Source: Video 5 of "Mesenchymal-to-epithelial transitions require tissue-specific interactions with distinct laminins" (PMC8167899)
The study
The authors use midgut formation in Drosophila melanogaster embryos to study how migrating mesenchymal cells become epithelial, and test the part played by laminins, proteins of the extracellular matrix, in midgut cell migration and in this transition.

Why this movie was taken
It is an example of the live recordings used to track posterior midgut (PMG) cells, here in an embryo mutant for wing blister (wb), which encodes one of the two Drosophila laminin alpha chains. Nuclei of PMG cells carry StingerGFP (greyscale, bright), driven by a Gal4 line. The tracked cells include principal midgut epithelial cells (nuclei under 3.5 µm) and interstitial cell precursors (nuclei over 5.5 µm). Single panel, one z-slice from a multiphoton stack with 1.5 µm steps, 25°C; embryos were mounted dorsally or laterally. The movie starts at the initiation of germband retraction; one frame every 2 min, 11 frames, played at 3 frames/s. No clock or scale bar is visible in the frames seen, and the orientation of this embryo is not stated.

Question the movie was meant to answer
How do posterior midgut cells move in an embryo mutant for wb, in speed, direction and coordination with their neighbours?

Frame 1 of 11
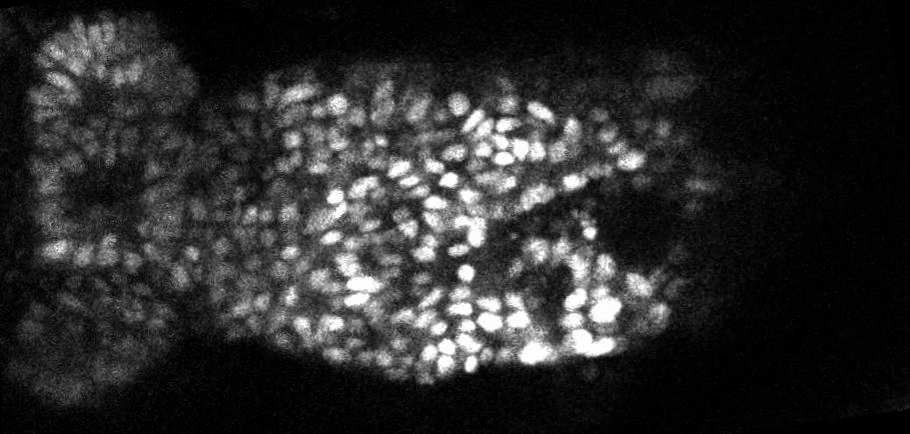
The posterior midgut (PMG) primordium is a mass of endodermal cells that, in normal embryos, invaginates at the posterior end of the germband, loses its epithelial organisation and migrates as two arms along the visceral mesoderm. While the germband is still folded over the dorsal side, that path first runs tailward, turns at the posterior pole and only then heads toward the anterior midgut, as the study's hemocyte-and-midgut recording shows; "forward" here therefore means along the path, away from the hindgut. Principal midgut cells in contact with the mesoderm then become epithelial (PMC4365492), and the larger-nucleated interstitial cell precursors travel with them. Laminins, trimers containing one of two alpha chains in flies, supply matrix that cells can bind through integrins. Loss of wb removes one chain but leaves LanA, so this embryo tests whether wb-containing laminin is needed for fast, directed, coordinated movement.

At the start of germband retraction, the StingerGFP-positive cells form a crowded, loosely ordered population: nuclei differ in size and long-axis orientation, as expected of mesenchyme. Toward one end, they diverge around a space without labelled nuclei, possibly yolk, and elongated nuclei line up along one edge. These two groups may be the migrating arms, and the largest bright nuclei in one of them may be interstitial precursors, although no scale confirms this. At the opposite end, dimmer nuclei are arranged radially, suggesting an epithelium, perhaps hindgut. The mutation has therefore not prevented a substantial PMG population from forming; one frame cannot reveal its movement.

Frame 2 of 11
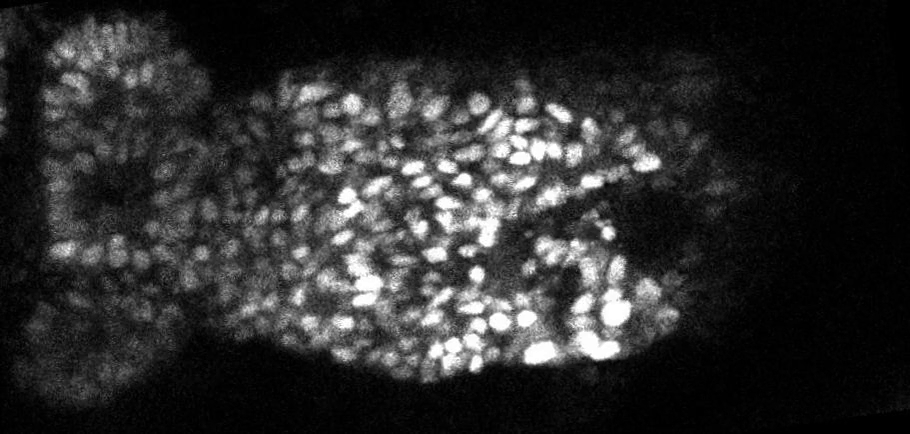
The PMG population is moving as a sheet-like stream toward its arm-bearing end, with neighbours largely keeping their places. In two minutes, nuclei in one arm, including the cluster and the elongated row lining the unlabelled space, advance about 1.7 times as far as the presumed hindgut nuclei at the opposite end, which shift the same way. Some of the movement is therefore shared, probably carriage by germband retraction or embryo drift; the excess suggests that this arm is also extending relative to the tissue behind it.

The other arm advances less. Its inner nuclei gain only slightly on the hindgut, and the large, bright nuclei at its outer margin together cover about two-thirds of the hindgut's distance. The hindgut's flank on the faster arm's side also moves farther than its other flank, so a small turn or tilt of the whole tissue contributes, but not enough to account for the full difference. The marginal lag could reflect weaker traction or different contact with the visceral mesoderm, but one interval cannot tie it to loss of wb. Coordinated forward movement clearly persists without wb, perhaps supported by LanA-containing laminin; whether it is slower than normal needs a control.

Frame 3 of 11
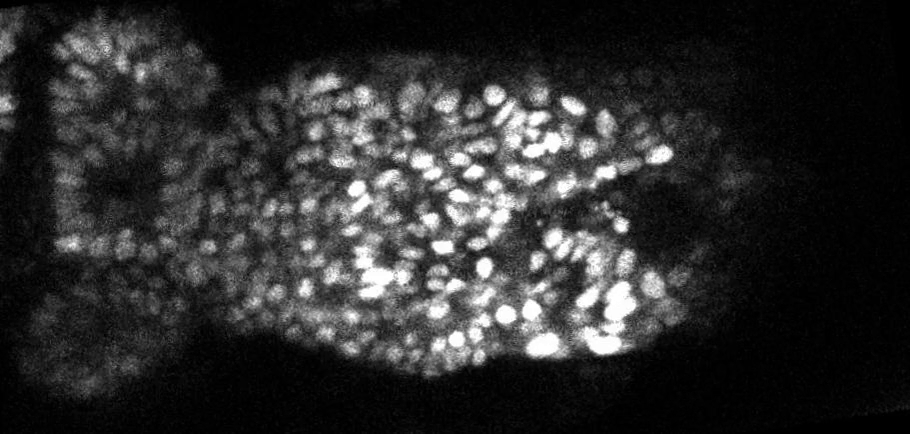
The PMG population keeps extending, but its two arms are shearing past each other, much as in the previous interval. All the tissue, presumed hindgut included, shifts sideways by a similar amount, so that component is probably embryo drift or roll. Along the gut axis, nuclei of the faster arm advance about 1.6 times as far as the hindgut nuclei, and its clustered nuclei and edge row keep their neighbours.

The slower arm shows a graded response: most inner nuclei bordering the unlabelled space just keep pace with the hindgut, whereas the large, bright nuclei at the outer margin advance less than half as far as the hindgut. Their lag is therefore deeper than in the first interval. Rigid rotation would not explain most of it, because the hindgut's own two flanks differ far less than the two arms do.

Those marginal cells may be interstitial precursors with weaker traction, or cells held by the adjoining tissue. Either could follow from altered matrix without wb, but a normal embryo might show similar asymmetry.

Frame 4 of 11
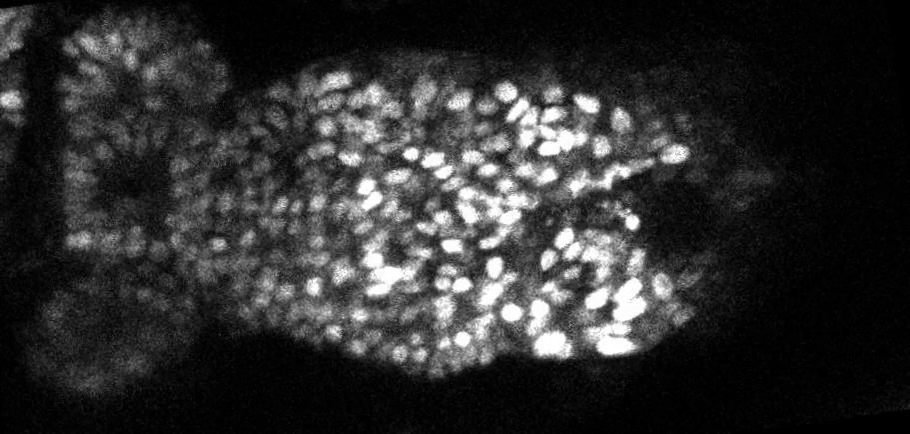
The faster arm is extending with its leading edge slightly ahead of its cluster, while its rear follows more slowly. Nuclei at the leading end advance about 1.6 times as far as the presumed hindgut and those of the cluster about 1.4 times; central PMG nuclei move only slightly faster than the hindgut. Along the yolk-facing edge, the leading nucleus keeps its distance from the bright nucleus behind it, and the signal between them now looks like a thin strand. This could mean cells stretched behind active leaders, though a small focus shift could also change their outlines.

In the slower arm, the large marginal nuclei no longer stall but move at roughly two-thirds to nine-tenths of the hindgut's pace, so their earlier lag was partly temporary, which weakens the idea of persistent tethering or poor traction. They may mostly be carried by the tissue, while the nearby inner nuclei gain only slightly on the hindgut. Most clusters keep their neighbours, so collective movement persists without wb, but it is uneven between arms; a control is needed to attribute that to laminin.

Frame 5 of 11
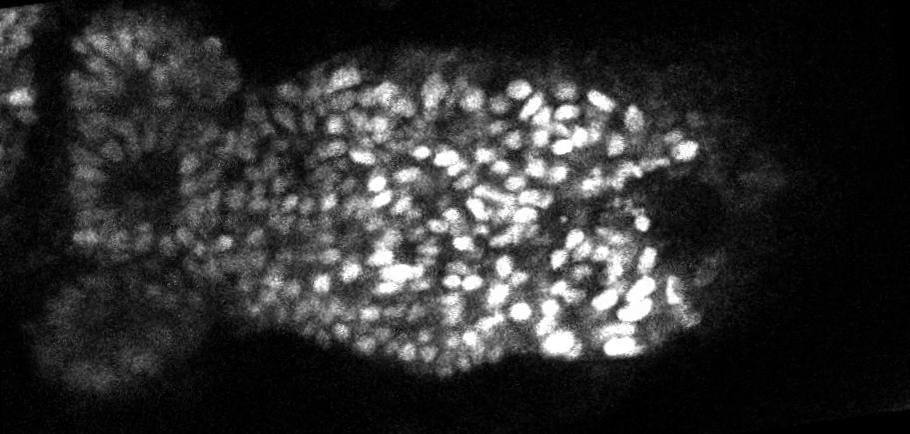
The two arms are shearing again, and the faster one advances largely as a block. Across its cluster and outer row, nuclei move about one and a half times as far as the presumed hindgut and keep their neighbours, whereas most slower-arm nuclei only slightly outpace the hindgut. One large, bright marginal nucleus trails once more, so the lag seen earlier is intermittent.

The yolk-facing strand behaves differently: the leading nucleus gains little beyond shared carriage, and nuclei at the strand's rear advance more than it does, closing up on it by about a quarter of a nuclear width. This argues against steady pulling by tip cells; protrusive advance followed by rear catch-up is possible, as is a push from cells behind.

Between the two streams, some central nuclei shift relative to adjacent ones, and a few signals look drawn out along the gut axis, perhaps deformed or rearranged by the shear, although overlap or nuclei entering the slice could look the same. Without wb, cohesion persists within groups, but speed still differs between them.

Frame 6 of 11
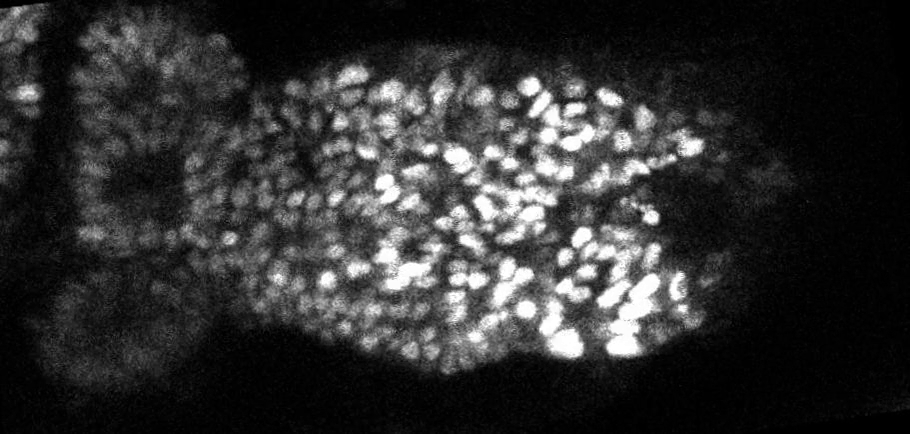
The faster arm is still extending as a cohesive block. Its clustered nuclei, with the same neighbours and spacing, move nearly twice as far as the presumed hindgut. The leading yolk-facing nucleus advances less than the cluster and only about as far as the hindgut, arguing further against continuous pulling by the tip alone.

The slower arm again moves in a graded way: nuclei bordering the yolk-like space only slightly outpace the hindgut, while most of the large marginal nuclei cover about half the hindgut's distance and just one keeps up. This pattern resembles shear across a loosely coupled mesenchyme, with marginal cells probably held back by crowding or by the adjoining tissue.

Between the arms, cells shift locally: in two neighbouring pairs the rear nucleus closes on the one ahead, although depth changes could exaggerate this. One drawn-out signal from the previous frame now looks like a shorter nucleus beside a dimmer one, so overlap is likelier there than the deformation I suggested. Without wb, then, cells keep a common forward direction while their speeds vary by position; only a control can show whether that variation is abnormal.

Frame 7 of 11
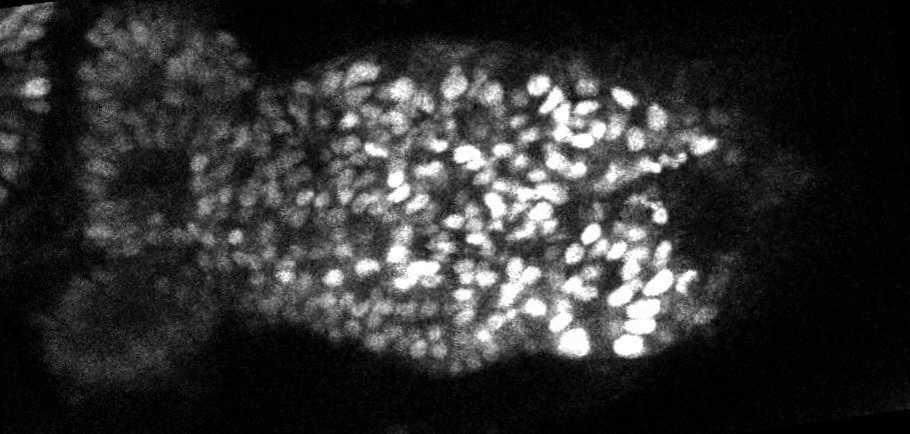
The faster arm now advances from front to cluster as one block, with its largest lead over the tissue behind since the first intervals. The leading yolk-facing nucleus and the cluster both move nearly twice as far as the presumed hindgut, and one outer nucleus exceeds that. The strand behind the leader follows almost as fast and barely changes length, although it looks thin and beaded. After two intervals in which the tip lost ground, it now only keeps pace with the cells behind it, so there is no sign that it drags them; force could arise throughout the arm, and nuclei alone cannot show where.

The slower arm speeds up as well: its inner nuclei advance about one and a half times as far as the hindgut, so both arms are extending in this interval. Among the large marginal nuclei, one moves up level with its neighbours, most of which keep roughly hindgut pace or slightly more, so these cells may slip past one another, although a depth change could mimic this. Their lag has lifted for now. Direction and most neighbour relations still persist without wb.

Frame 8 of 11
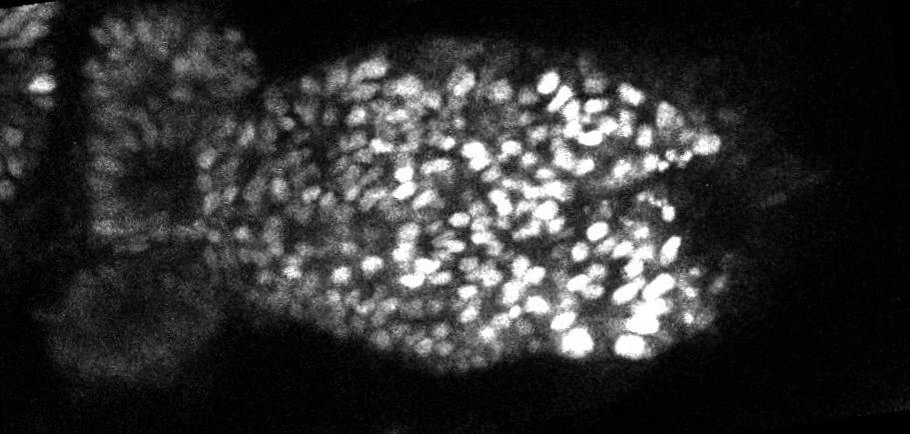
The arms have nearly stopped extending relative to the tissue behind them, so most forward movement here looks like shared carriage. The presumed hindgut, the central PMG nuclei and the inner slower-arm nuclei take similar steps, while the faster arm's cluster gains a little and keeps its neighbours.

At the yolk-facing edge, the leading nucleus falls behind even the hindgut's step, while a nucleus at the rear of the strand moves up about as far as the cluster. The strand shortens slightly, and this is the third of the last four intervals in which the tip has lost ground to the cells behind it. Its beads now look small and separate; they could be cut-through nuclei or fragments of dying cells, so I may have been wrong to read them as stretched followers.

In the slower arm, the large marginal nuclei lag behind the hindgut again, and two press closer together. Intermittent drag from adjoining tissue or crowding could explain this, though nuclei changing depth could mimic the crowding. Without wb, direction is still shared, but advance over the hindgut comes in bouts.

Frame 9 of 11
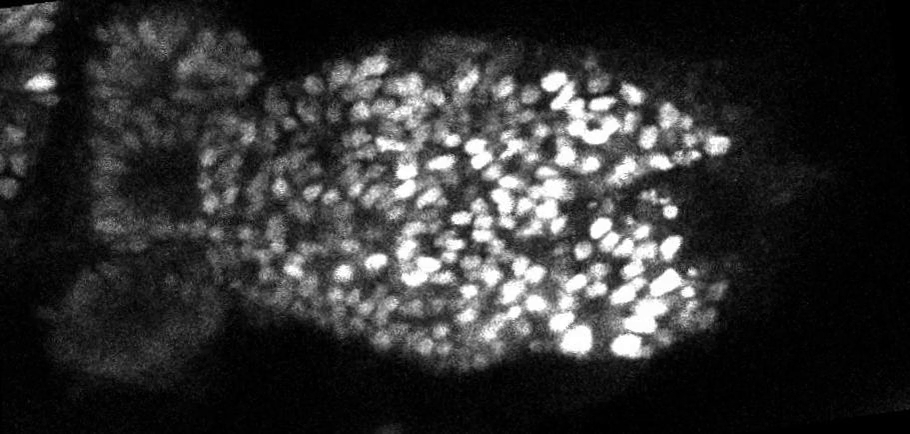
The whole tissue nearly pauses. The presumed hindgut, the central PMG nuclei and the inner slower-arm nuclei hardly shift, and the faster arm's cluster takes its smallest step so far, gaining only slightly on the hindgut while keeping its neighbours around the same dark centre. Shared carriage has therefore almost ceased, and most PMG advance has ceased with it.

The exception is the yolk-facing edge of the faster arm: the leading nucleus goes more than twice as far as the cluster, and the strand's small beads and the nucleus behind them advance with it more than the cluster does. The beads are probably attached to these cells or moving alongside them. This local movement, made while carriage is nearly absent, is the clearest sign of active cell migration here, although two overlapping nuclei at the tip could exaggerate the step.

The large marginal nuclei stall or slip slightly backward, as if held or weakly migrating. Without wb, cells at one edge can therefore still move forward on their own, perhaps using LanA-containing laminin, but the two sides are poorly matched.

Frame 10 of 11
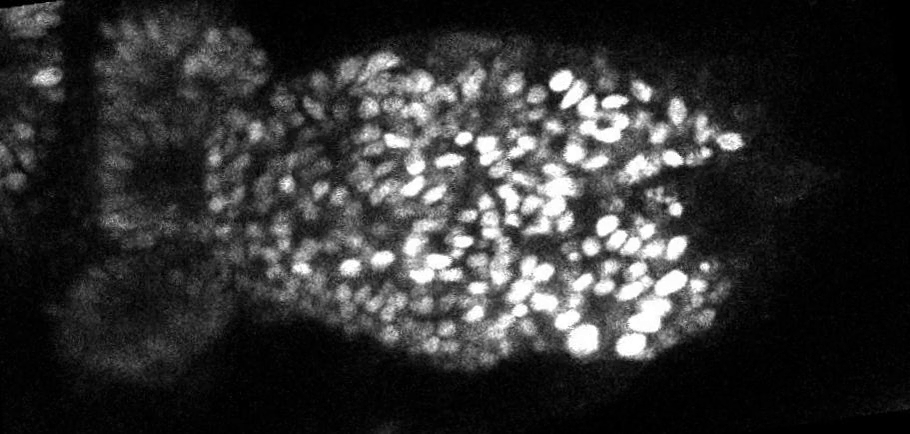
Shared carriage has resumed: the presumed hindgut, almost still in the last interval, now moves forward about as far as the rear of the PMG. On top of this, the faster arm extends clearly. Its cluster, keeping its neighbours around the dark centre, advances about 1.6 times as far as the hindgut, and the leading yolk-facing nucleus about twice as far, so the tip gains on the cluster for a second interval running. Beside the cluster, a short row of elongated nuclei spreads apart because its outermost member lags, so even this cohesive arm has some slip toward its margin.

Central nuclei just behind the fork stay close to hindgut pace, and the slower arm is mixed: some nuclei on its hindgut side gain slightly, those bordering the yolk-like space match the hindgut or fall just behind, and most of the large marginal ones lag. Extension is thus again confined mainly to one arm, from its front back to its cluster, which fits cells migrating ahead of tissue that is mostly being carried, although nuclei cannot show where force arises. Without wb, direction and local neighbour relations persist, but propulsion remains uneven; laminin's contribution cannot be isolated here.

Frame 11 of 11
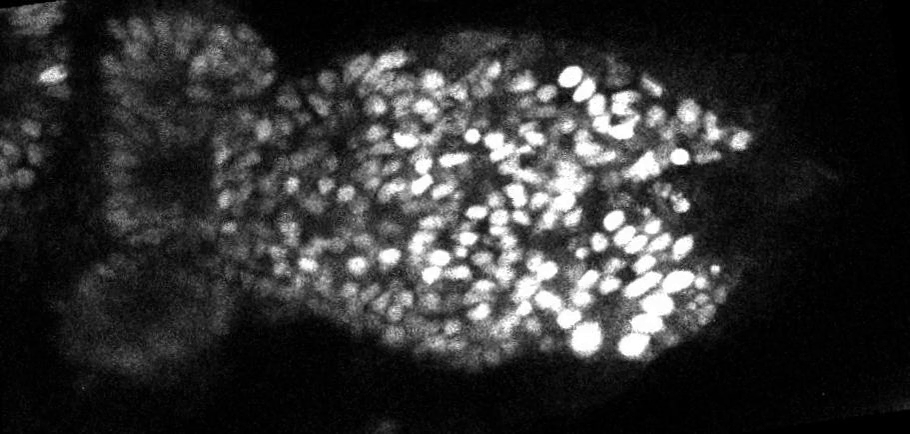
The faster arm ends with its cluster pushing up behind a slower tip. The clustered nuclei and those just behind them advance about 1.7 to 1.8 times as far as the presumed hindgut, while the leading yolk-facing nucleus manages about 1.4 times. The strand behind the tip keeps its length, and its nuclei gain only slightly on the hindgut, so the cluster closes up on the whole edge. Pulling by the tip cannot account for this advance. The ring of nuclei around the dark centre also changes shape and seems to open at its front, so cells inside the cluster may be rearranging, although a depth change could mimic this.

In the slower arm, inner nuclei roughly match the hindgut, but the large marginal ones move less than half as far. Their repeated lag revives my idea of drag or weak traction.

Over about 20 minutes, PMG cells in this wb mutant keep a forward direction and most neighbours, but advance in bouts and unequally between arms. Remaining LanA-containing laminin may sustain this movement; deciding whether it is slow or poorly coordinated requires control tracks.

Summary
The posterior midgut (PMG) moves as a mesenchymal stream that splits into two arms around a probable yolk space. In normal embryos, these cells use visceral mesoderm as their substrate and laminin-containing matrix supports them. Here, without the Wb alpha chain, the cells still advance away from the presumed hindgut, along a path that at this stage probably runs tailward. The hindgut moves the same way, quickest over the first 8 minutes and almost stopping around 14–16 minutes, so shared carriage (germband retraction or drift) accounts for much of the movement. By 20 minutes, the cluster and tip of one arm have travelled about 1.6 times as far as the hindgut, roughly eight nuclear widths against five. Central PMG cells range from hindgut pace to slightly faster, while the large nuclei at the other arm's outer edge cover only about half to three-quarters of its distance. The faster arm's tip and cluster end almost the same distance apart as they began: tip and rear trade small leads, but the arm moves mainly as a block. Its gain over the hindgut is smallest between 12 and 16 minutes.

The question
The movie answers this partly. PMG cells in this *wb* mutant share a forward direction along nearly straight tracks, with little wandering or reversal, and most followed cells keep their neighbours. Speed varies by position: the faster arm's cluster moves two to three times as far as the large marginal nuclei. Frames 8–9 best separate local movement from carriage: the tissue, including most of the PMG, nearly pauses while the faster arm's yolk-facing tip moves on. In the study's wild-type example, both arms gain about three to five nuclear widths on the hindgut in 20 minutes; here one gains about three and the other little or nothing. This hints at weaker, less even advance, but rests on one embryo and one slice each, with different tilt and possibly stage. Absolute speed is unavailable without a scale. Other work shows that caudal visceral mesoderm cells need Wb but not LanA to migrate over the same substrate (PMC3174947), so an indirect contribution is possible.

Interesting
1. The two arms advance unequally here, whereas both outrun the hindgut in the wild-type example. The faster arm's bright tip begins behind the other arm's visible front and ends slightly ahead, but dimmer nuclei beyond it in the first frames fade later, so apparent overtaking may reflect what the slice captures. The hindgut also dims as PMG nuclei brighten, which fits a depth shift or accumulating reporter. Confidence is moderate for unequal speed, low for overtaking and low for a *wb* cause. Volumetric tracking of both arms in control and *wb* embryos would test it.

2. A dark pocket inside the slower arm, clear in frame 1, fills progressively with nuclei by about frame 6, while a ring of nuclei in the faster arm surrounds a dark centre in frames 8–11. Cells may be closing gaps or reorganising around unlabelled cells. Confidence is low because of depth changes; a membrane marker with full z-stacks would distinguish these.

3. Small bright beads lie at the slower arm's yolk-facing edge from frame 1 and along the faster arm's strand in about frames 6–10. They could be fragments of dying cells, perhaps reflecting poor matrix contact, or nuclei cut by the slice. Confidence is low. A live caspase reporter, compared with controls and after restoring *wb*, would test this.

